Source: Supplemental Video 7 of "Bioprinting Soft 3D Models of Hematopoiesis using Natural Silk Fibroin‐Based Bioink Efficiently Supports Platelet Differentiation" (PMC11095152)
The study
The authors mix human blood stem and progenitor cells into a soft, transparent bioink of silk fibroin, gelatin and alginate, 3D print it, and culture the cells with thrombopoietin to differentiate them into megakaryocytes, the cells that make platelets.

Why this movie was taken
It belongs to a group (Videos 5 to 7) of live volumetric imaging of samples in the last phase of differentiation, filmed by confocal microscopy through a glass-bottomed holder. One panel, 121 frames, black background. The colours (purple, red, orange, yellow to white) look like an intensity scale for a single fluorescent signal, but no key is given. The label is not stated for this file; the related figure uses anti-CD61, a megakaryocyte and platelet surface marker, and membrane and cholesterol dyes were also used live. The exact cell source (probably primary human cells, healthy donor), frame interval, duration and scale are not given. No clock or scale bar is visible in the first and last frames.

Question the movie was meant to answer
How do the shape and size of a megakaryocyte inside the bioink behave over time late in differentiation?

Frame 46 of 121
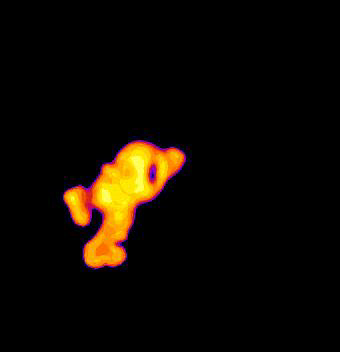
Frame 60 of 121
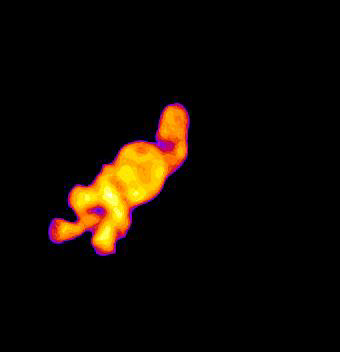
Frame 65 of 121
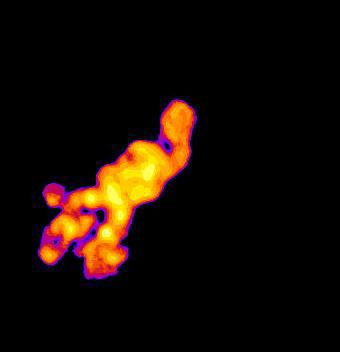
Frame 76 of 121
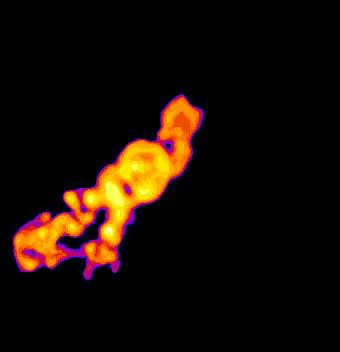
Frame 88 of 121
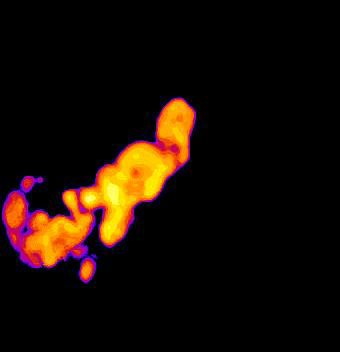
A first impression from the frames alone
The same sequence at both poles: smooth thick process, then collapse, then abrupt branching and volume gain. Seen: at the angular pole a smooth, thick process persists to about frame 49, is reduced to a stump by 55, and is replaced by ragged, fine branching by 62. At the rounded pole a smooth shaft persists to about 107, is a compact lobe by 110, and is followed by a ragged branched structure at 113 to 121. The companion volume values in the notes dip and then rise both times, from about 67,000 to 105,000 and from about 100,000 to 158,000, a similar relative rise of a little over half. The late mass also overlies the place the shaft's head had occupied (frames 60 to 107), and a dim patch is already there at 112. Inference: collapse may be a priming step in which a smooth, pressurised or actin-rich process is dismantled before its membrane spreads as thin branches. This is an alternative to my reading that the late mass is a neighbour. Part of the shaft could have thinned below the segmentation cut-off and been drawn again when it reconnected.

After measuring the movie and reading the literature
Arms shorten, then branched membrane appears; cause unshown
In one platelet-making cell an arm shortens at each end before ragged membrane appears there, but the two events unfold differently, a third lost arm never re-branches, and part of the sudden volume gain probably comes from how the cell was outlined by software.

The test that would settle this cannot be run: no unmasked image covers frames 105-114. A substitute went against my first idea. I had supposed that the shaft at the rounded pole dimmed out of the segmentation mask. Instead its tip stays bright until it goes (about 200, as before), while the tip moves back over several frames. Real shortening, or pinching off of a bright head, is therefore likelier.

What is seen is one cell. At the angular pole a forked foot is lost between 51 and 57, and ragged branches grow over about eight frames. At the rounded pole the shaft shortens at 107-109 and a dim branched mass appears at 113-114. The quoted volumes, from Video 6, are right trough to peak; from the peak before each dip the gain is about a third.

The second rise is unlike the first: 4828 pixels in one frame, three quarters of them away from the old outline. An unlisted dip and jump at 80-88 is also abrupt. There the paper's Figure 5d helps, showing the same cell unmasked (panels matched by eye). A large hollow lobe is present while the mask holds only its rim; pieces then drop out and return at 88. The Methods describe classification and connected components. I infer that delayed inclusion also explains much of the 113 jump, at about 60%. Fast growth within an interval of unknown length is not excluded: the new material persists at similar brightness. The last unmasked panel shows that it is real, thin, hollow membrane.

Collapse as a priming step is not supported. Ragged material follows 2 of 3 process losses in this cell; the third, at 78-84, leaves a smooth stump for about 37 frames. It follows 0 of 2 in Video 5. That is 2 of 5 events in three cells, with no readout of pressure, actin or myosin. Cause is untested, and I claim nothing beyond these cells.

The nearest paper opened, PMC6211653, already reports megakaryocyte extensions that protrude, retract and detach in mouse marrow, and surface area rising with extension. The source text describes plump pseudopodia followed by branching. What remains is a single human example in gel, and a caution: the raw volume trace mixes biology with mask changes, and the smooth curve in Figure 5d shows neither dip. Figures 6 and 7 and Videos 8 and 9 are static and cannot test the order.

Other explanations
A. Collapse primes branching (first reader): about 10%. For: order holds in 2 of 3 losses in this cell, and a check favours real shortening at the second. Against: third loss (78-84) leaves a smooth stump for about 37 frames, stump also in unmasked panel 5; 0 of 2 Video 5 cells (process detached after about 50 with no new one to 121; the other lost early bulges and made only small ones much later). No actin, myosin, tubulin or pressure readout. Two events cannot separate cause from order.
B. Late mass is a neighbouring cell: about 8%. For: remote and sudden. Against: not seen in unmasked panel 5; hollow and joined to the body in panel 6. Arrival between about 86 and 113 not excluded.
C. True growth within one interval: about 20% (competes with delayed mask inclusion for the 113 jump). For: material is real; pixels keep similar brightness on arrival and 3 frames later (136 to 130), so it is not a one-frame glitch; the tip was already moving out again at 112; frame interval is unknown and may be long. Against: 90 px reach in one frame.
D. Bright shaft head pinched off rather than retracted at 108-109 (401 interior px lost in one step): about 25% for that step. Not separable without raw stacks.
E. Damage or death: may coexist, about 20% as driver. For: hollow lobes, debris, static angular pole. Against: core signal 199-209, easing to about 189-200; no viability dye.

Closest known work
Nearest: PMC6211653 (opened): mouse marrow megakaryocyte extensions protrude and retract over 20 minutes, one protrusion was found detached, and surface area rises with protrusion length. Same: thick, reversible protrusions, detachment, membrane gain. Differs: mouse in vivo, no collapse-then-branch sequence in the passages read. Left as new: only a single-cell example in soft silk gel. PMC11095152 (source, opened): plump pseudopodia then branching; no collapse step mentioned. PMC4397066 (opened): blebbing with early apoptosis under actin inhibition; bears on rival E. PMC6406210 (opened): no match for the words searched. From memory only, untested: cultured proplatelets extend, retract, bend and branch (Italiano 1999).

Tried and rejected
Shaft dimming out of the mask at 107-110: tested and not supported; withdrawn. Field shift at 113: none seen. Faint signal outside the mask: 8x and 15x gain shows only compression blocks, so the movie cannot reveal masked-out material. General bleaching as cause of the 107-112 loss: core steady. Video 6 as a repeat: same cell and mask. Computed matching of figure panels: not possible, done by eye. Classing the whole finding as an artefact: withdrawn, because the shortening looks real.

